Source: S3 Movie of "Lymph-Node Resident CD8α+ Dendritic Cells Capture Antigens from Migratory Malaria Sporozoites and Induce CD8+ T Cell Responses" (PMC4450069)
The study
The authors put Plasmodium berghei sporozoites, the malaria stage injected by mosquitoes, into mouse skin and study how CD8+ T cells in the draining lymph node respond to parasite antigen.

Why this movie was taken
To follow T cells and dendritic cells live in the popliteal lymph node of an anaesthetised CD11c-EYFP mouse, by two-photon microscopy, 12 h after intradermal injection of 1×10^5 P. berghei CS5M sporozoites (irradiated, according to the matching figure legend). These parasites carry the SIINFEKL peptide in their circumsporozoite protein. Yellow: CD11c-EYFP cells (dendritic cells). Green: transferred GFP OT-1 CD8+ T cells, whose receptor recognises SIINFEKL. Red: transferred tdTomato polyclonal CD8+ T cells of mixed specificity, for comparison. Both T cell types were given 1 day before the parasites. Parasites are not labelled in this movie. Single panel, opening with a title card; each image is from a 60 µm z stack, one every 40 s, for about 40 min. Clock in h:min:s; scale bar 30 µm.

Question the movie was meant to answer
How do OT-1 and polyclonal CD8+ T cells move and behave in the same lymph node, and how does each relate to the CD11c+ cells?

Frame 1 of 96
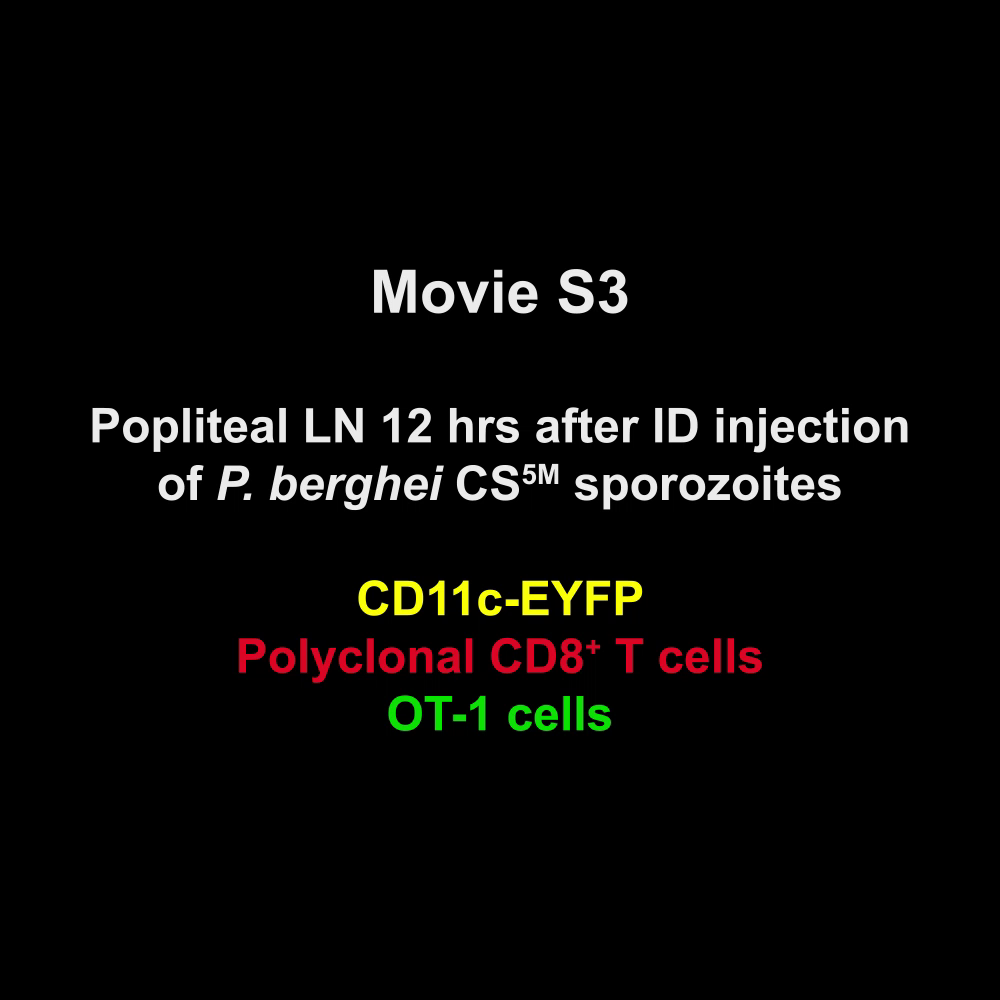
The system is a mouse popliteal lymph node draining skin that received sporozoites 12 h earlier, where rare naive CD8+ T cells must find dendritic cells displaying their peptide on MHC class I. In resting nodes, naive T cells crawl quickly over the stromal network, guided partly by CCR7 ligands, and touch many dendritic cells for only minutes each. When a T cell receptor binds its peptide–MHC strongly, calcium signalling and LFA-1 adhesion to ICAM-1 slow the cell and hold it on the presenting cell, giving time for activation.

Here the OT-1 cells can recognise SIINFEKL from the circumsporozoite protein, whether carried in by migrating skin dendritic cells or taken up by node-resident ones from sporozoites that reached the node. The polyclonal CD8+ cells share the same tissue but mostly lack that specificity, so they report whether any slowing is antigen-driven or a general effect of inflammation or poor tissue condition. CD11c-EYFP marks mainly dendritic cells, though some macrophages also express it, and it does not show which cells carry antigen.

This opening frame is only the title card, confirming the 12 h time point and the three populations. No cells are visible yet, so their motility and contacts remain unknown.

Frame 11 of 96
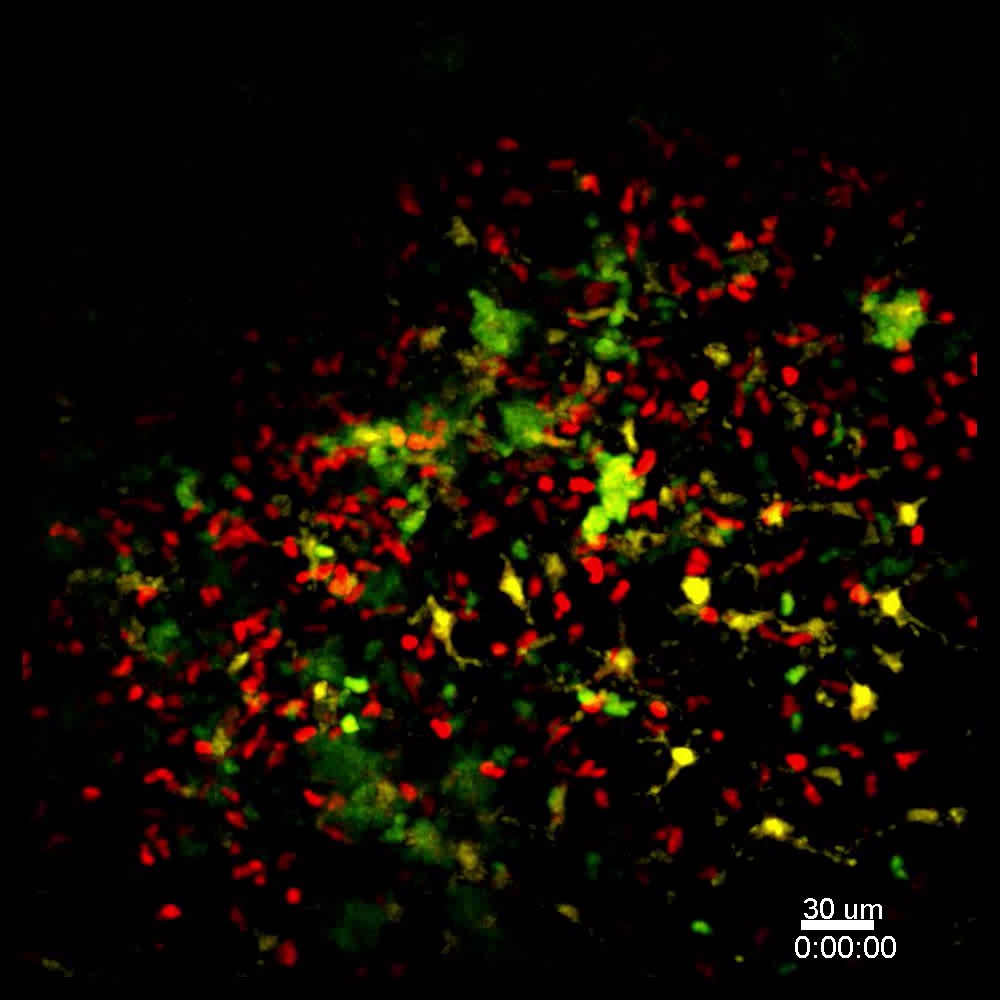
By 12 h, many OT-1 cells have gathered into clusters while the polyclonal CD8+ cells remain spread singly through the same tissue, so the gathering looks specific to the antigen receptor and not a general effect of inflammation. Several OT-1 clusters are about 25–35 µm across, several T cell widths, with individual cells merging at their edges; a minority of OT-1 cells are still alone. Polyclonal cells lie right beside the clusters without accumulating in them, and many are elongated, as crawling T cells are.

CD11c+ cells with branching processes lie throughout, and some clusters contain or abut CD11c-EYFP signal. Probably a dendritic cell presenting SIINFEKL sits within such clusters, holding OT-1 cells through receptor and LFA-1 adhesion, though GFP–EYFP spectral overlap makes a hidden core uncertain. T cell–T cell adhesion could also contribute. Many CD11c+ cells have no OT-1 cluster, consistent with only some carrying enough antigen. This is time zero, so arrest and motility are still untested.

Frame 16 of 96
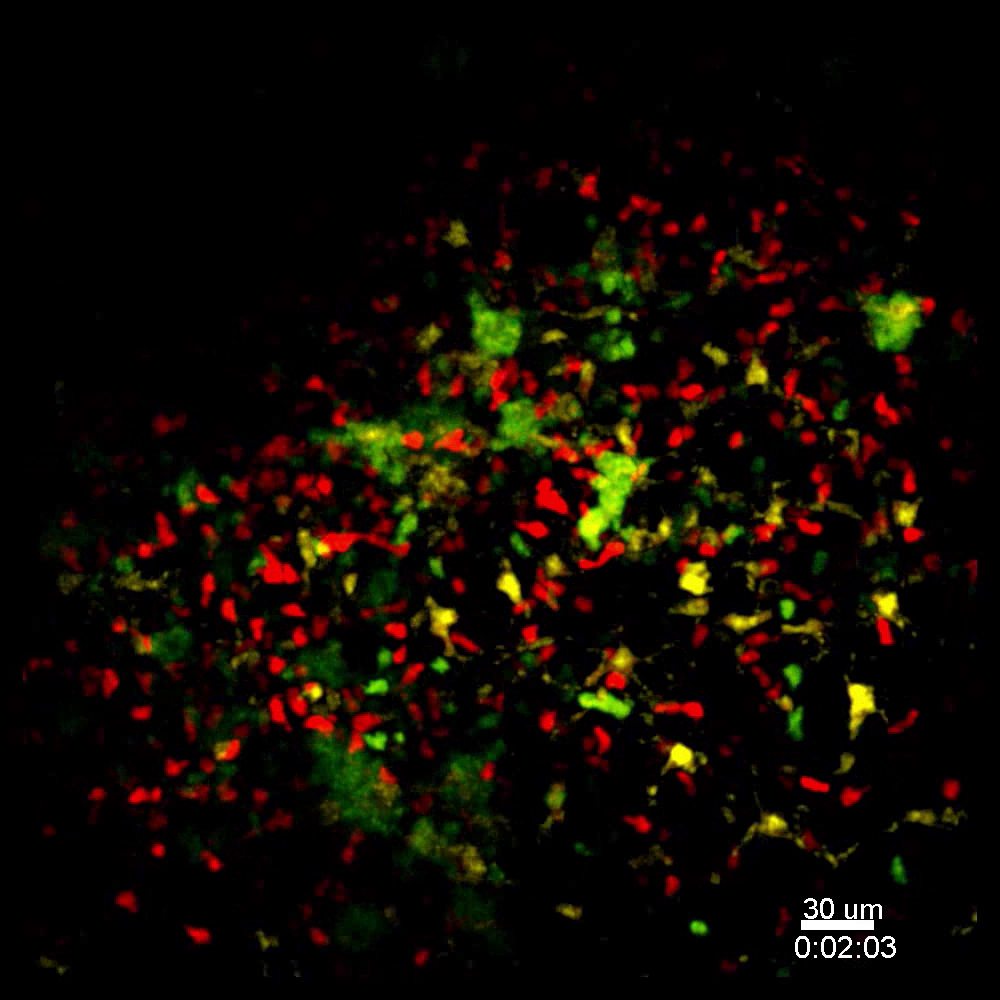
Over these two minutes the OT-1 clusters hold their places while polyclonal CD8+ cells keep crawling around them, the first direct sign that OT-1 cells are arrested. Because the polyclonal cells rearrange from one 40 s image to the next, often elongated, poor tissue condition or general inflammation is unlikely to explain the halt. Receptor signalling that strengthens LFA-1 adhesion probably does.

Polyclonal cells appear at the edge of the large central cluster and are soon replaced by others, suggesting brief encounters without retention, though in a projected stack some may pass above or below it. Dendritic cell bodies stay put while their fine processes change shape, probably still sampling passing T cells.

Not all OT-1 cells behave alike: some outside clusters barely move, including a small group beside a branched CD11c+ cell, while a few near the deeper, diffuse clusters appear to shift and elongate, perhaps still searching. Two minutes cannot establish lasting contacts, and exchange of cells within clusters would be missed.

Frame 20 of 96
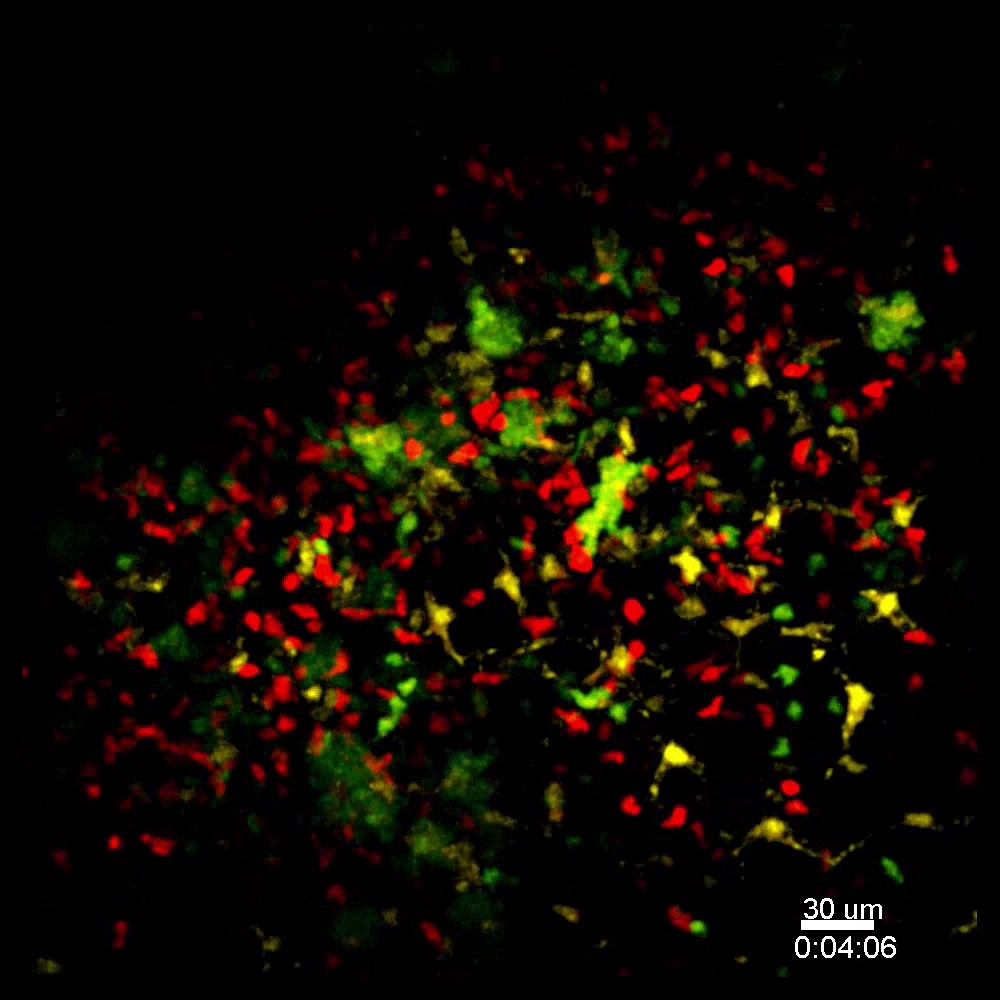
The OT-1 arrest holds through four minutes, yet the small group beside a branched CD11c+ cell loosens from a compact bar into an irregular string without leaving it. Probably cells reshuffle within a stable contact, as arrested T cells elsewhere remain able to crawl locally. Left of this group, a few loose OT-1 cells move and draw into a short chain, so some OT-1 cells are still mobile and may be meeting others or a dim presenting cell.

Most polyclonal cells keep changing places, but one rounded cell stays beside the left-hand cluster throughout, and others seem to linger at the central one. My earlier reading of quick replacement there was therefore too strong: some polyclonal cells pause, perhaps from normal stop-and-go migration or crowding, or a rare antigen match.

Several dendritic cells extend processes from fixed bodies, one by about 20 µm, enlarging the surface that passing T cells can contact.

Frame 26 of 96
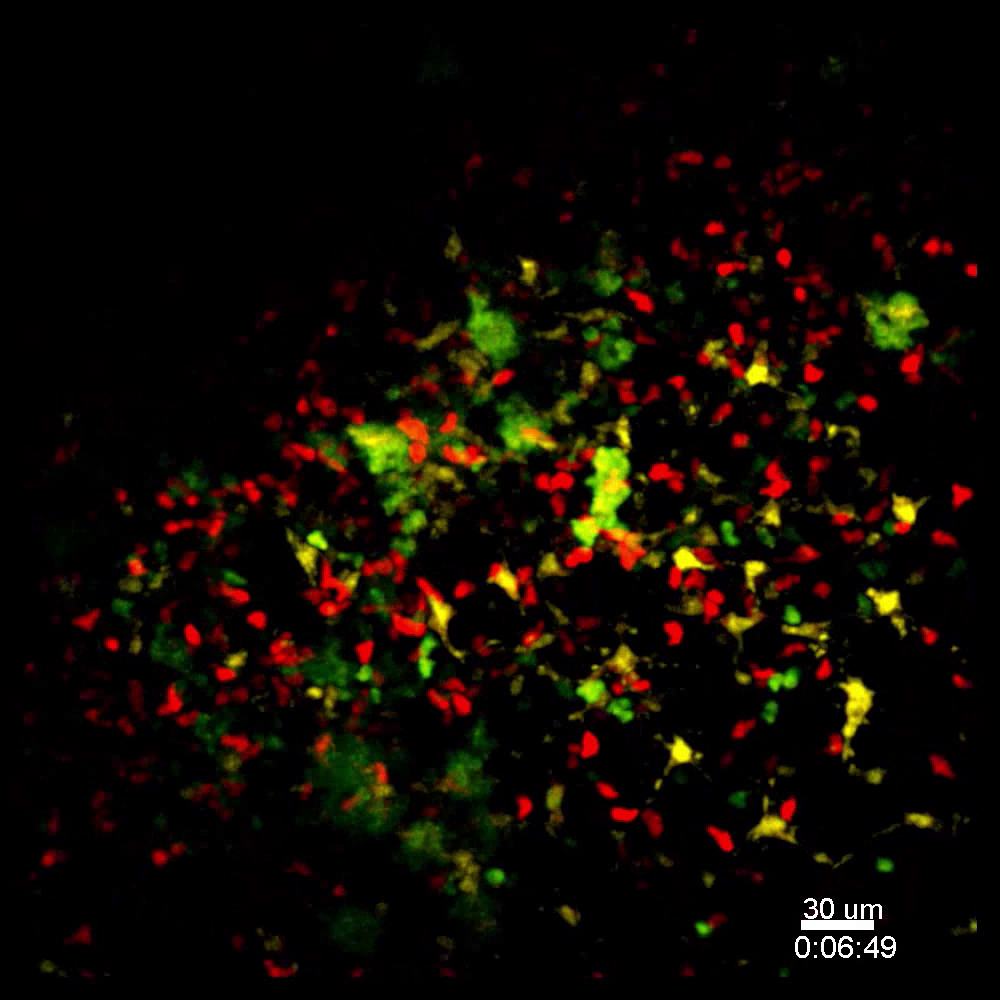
The OT-1 cells now separate more clearly into a held majority and a few still-mobile cells. The large clusters stay anchored for nearly seven minutes, although the central one keeps changing outline, so its members probably crawl or jostle while adhesion holds the group. Beside the branched CD11c+ cell, the loose string draws back into two compact clumps, which supports local reshuffling within a lasting contact.

The short OT-1 chain I described earlier was transient: its cells separate within a minute, and some elongate and appear to move about 25 µm toward another CD11c+ cell. They may not yet have met enough antigen. OT-1 cells also trail below the left-hand cluster, but whether they are joining or leaving is unclear.

Polyclonal cells continue to pass, briefly lining up between two clusters, perhaps along a shared stromal path, then rearranging. Dendritic cell bodies remain fixed, while some long processes shorten or leave the imaged depth.

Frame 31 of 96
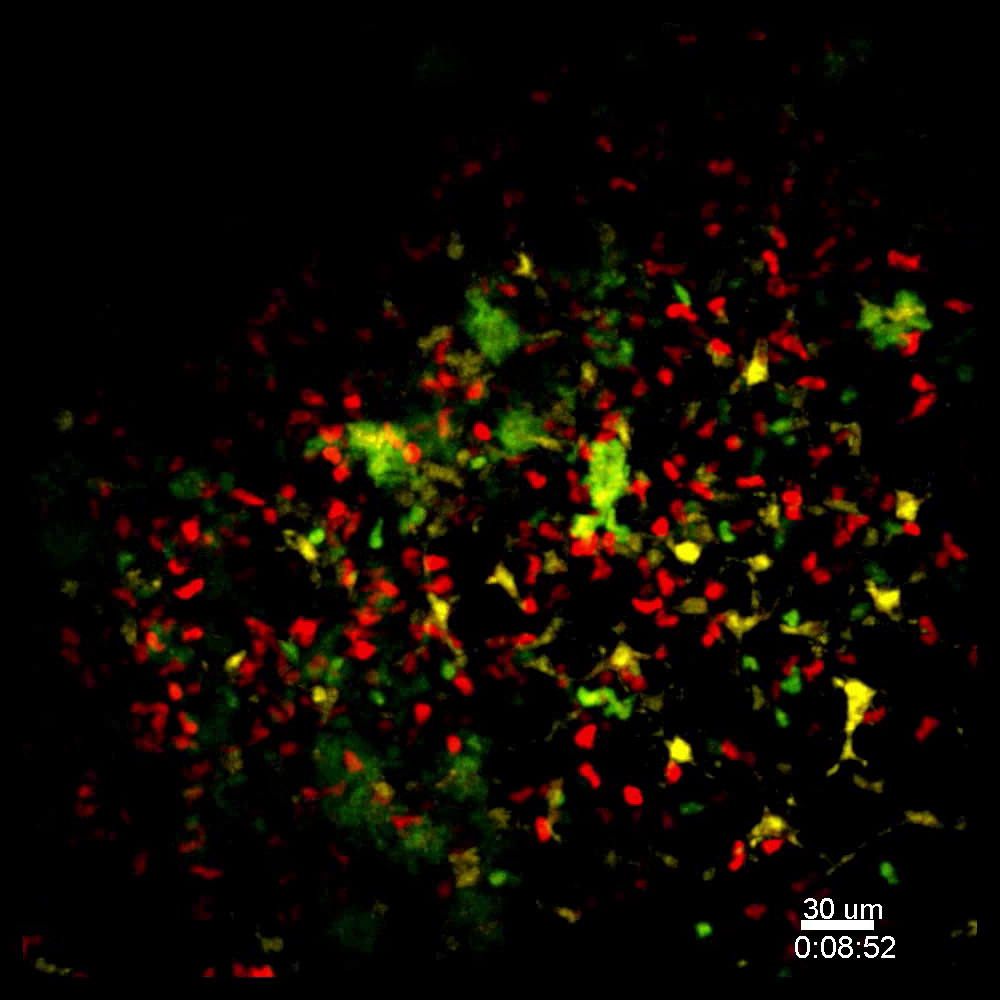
The arrested OT-1 population stays anchored for nearly nine minutes, but adhesion holds these cells without freezing them. The two clumps beside the branched CD11c+ cell spread and join into a wavy string again, a second cycle of loosening without departure, and the central cluster's lower end splits into short lobes. Its members are probably crawling over one another or over a presenting cell's processes.

A single OT-1 cell stays against the spindly CD11c+ cell below the left-hand cluster, so retention does not require a crowd. In contrast, the elongated OT-1 cells near a process of another CD11c+ cell change shape and are no longer there by the end, suggesting a brief contact, though they could have left the imaged depth.

Most polyclonal cells keep rearranging, but the place under the tip of the central cluster's lower lobe is filled in every image, most simply by one lingering cell. Touching held OT-1 cells or their presenting cell may slow some T cells without the matching receptor. One bright CD11c+ cell near that cluster rounds up, while most others keep their positions and remodel their processes.

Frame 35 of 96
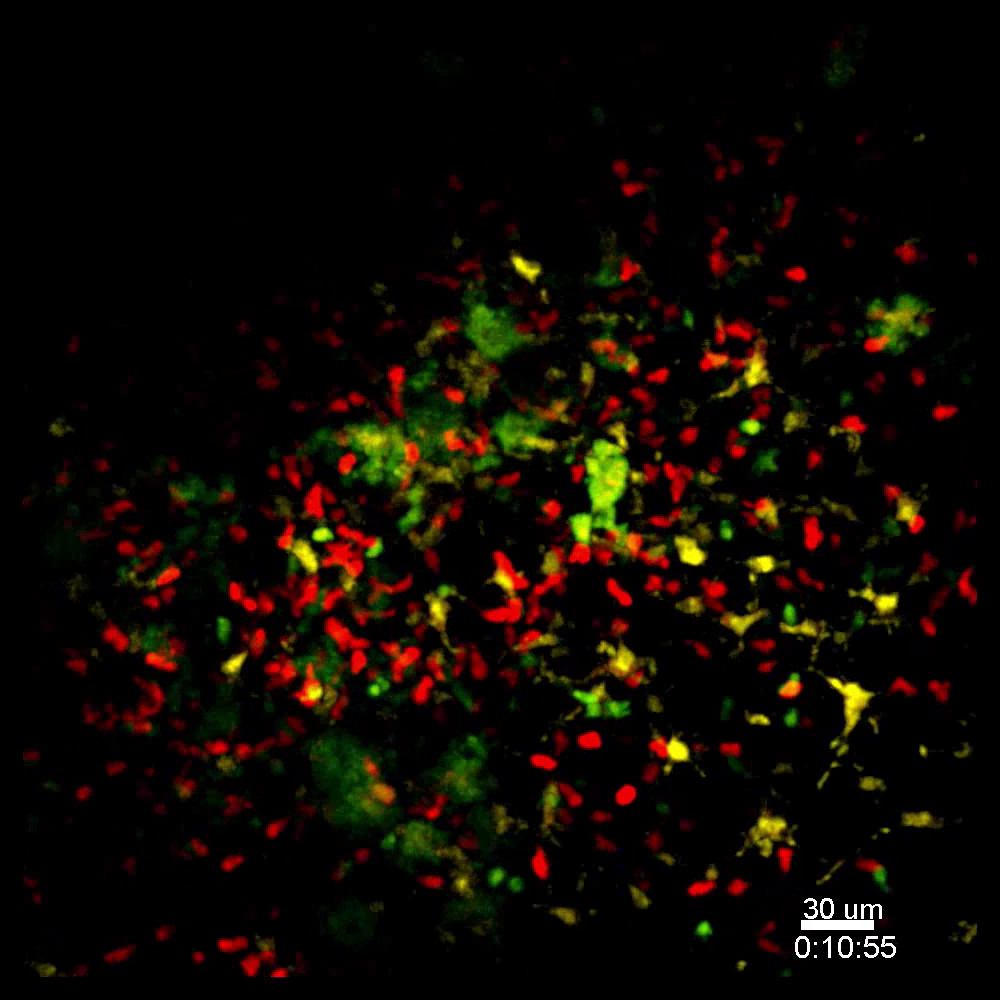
The small OT-1 group beside the branched CD11c+ cell stays in place through a third reshaping, gathered round a small CD11c-EYFP core. The core's fine process has been visible at this spot since the first image. The wavy string arches upward, then becomes a compact, lobed group around that core. This strengthens the idea that a presenting cell's arm anchors the T cells while they crawl along it, though a projected stack cannot prove contact. The large clusters also stay anchored at nearly eleven minutes.

Some lone OT-1 cells barely move either, including one near the lower edge with no obvious CD11c+ partner; it may touch a dim process or a CD11c-EYFP-negative cell.

Most polyclonal cells keep crawling and press briefly against several CD11c+ cells, such as the one below and left of the central cluster. They therefore probably have access to dendritic cells but lack the signal to stay. The bright CD11c+ cell that rounded up is irregular again, so its rounding was transient remodelling.

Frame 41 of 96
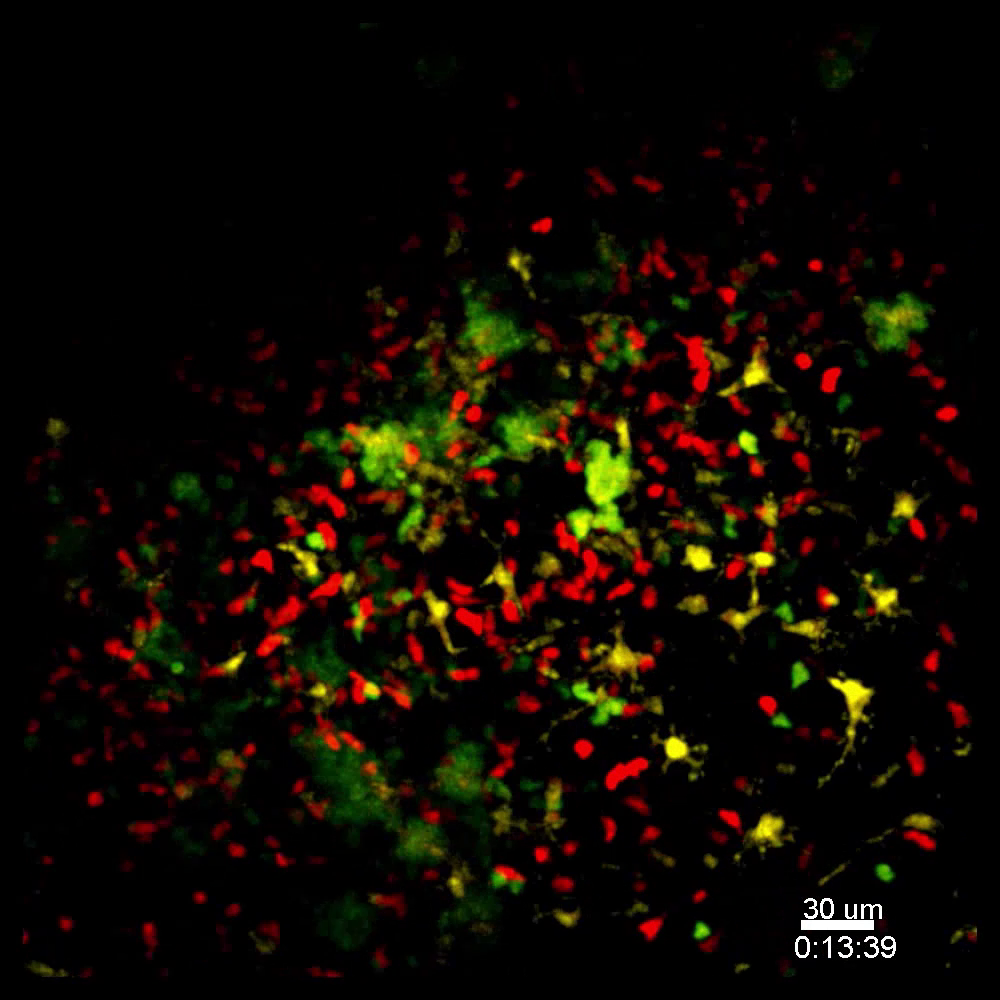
The OT-1 cells keep their arrested state past thirteen minutes, with the large clusters and several lone cells, including the one near the lower edge, still within about a cell width of where they were. One OT-1 cell of the small pair in the polyclonal-rich area, however, appears to crawl about 30 µm in under three minutes. That is near the speed of naive T cells in resting nodes, so a few antigen-specific cells are probably still searching.

Polyclonal cells give a useful contrast: several crowd around a CD11c+ cell below and left of the central cluster for one to two minutes, then spread away, leaving its processes more exposed. Dendritic cell contact alone therefore does not hold most T cells. The polyclonal cell under the central cluster's tip, in place for about ten minutes, stretches and pulls away as well, so a longer pause can still end in departure.

The upper edge of the central cluster now adjoins a more distinct CD11c+ process, which fits a presenting cell anchoring it, though depth overlap remains possible. The small group beside the branched CD11c+ cell reshapes again without leaving.

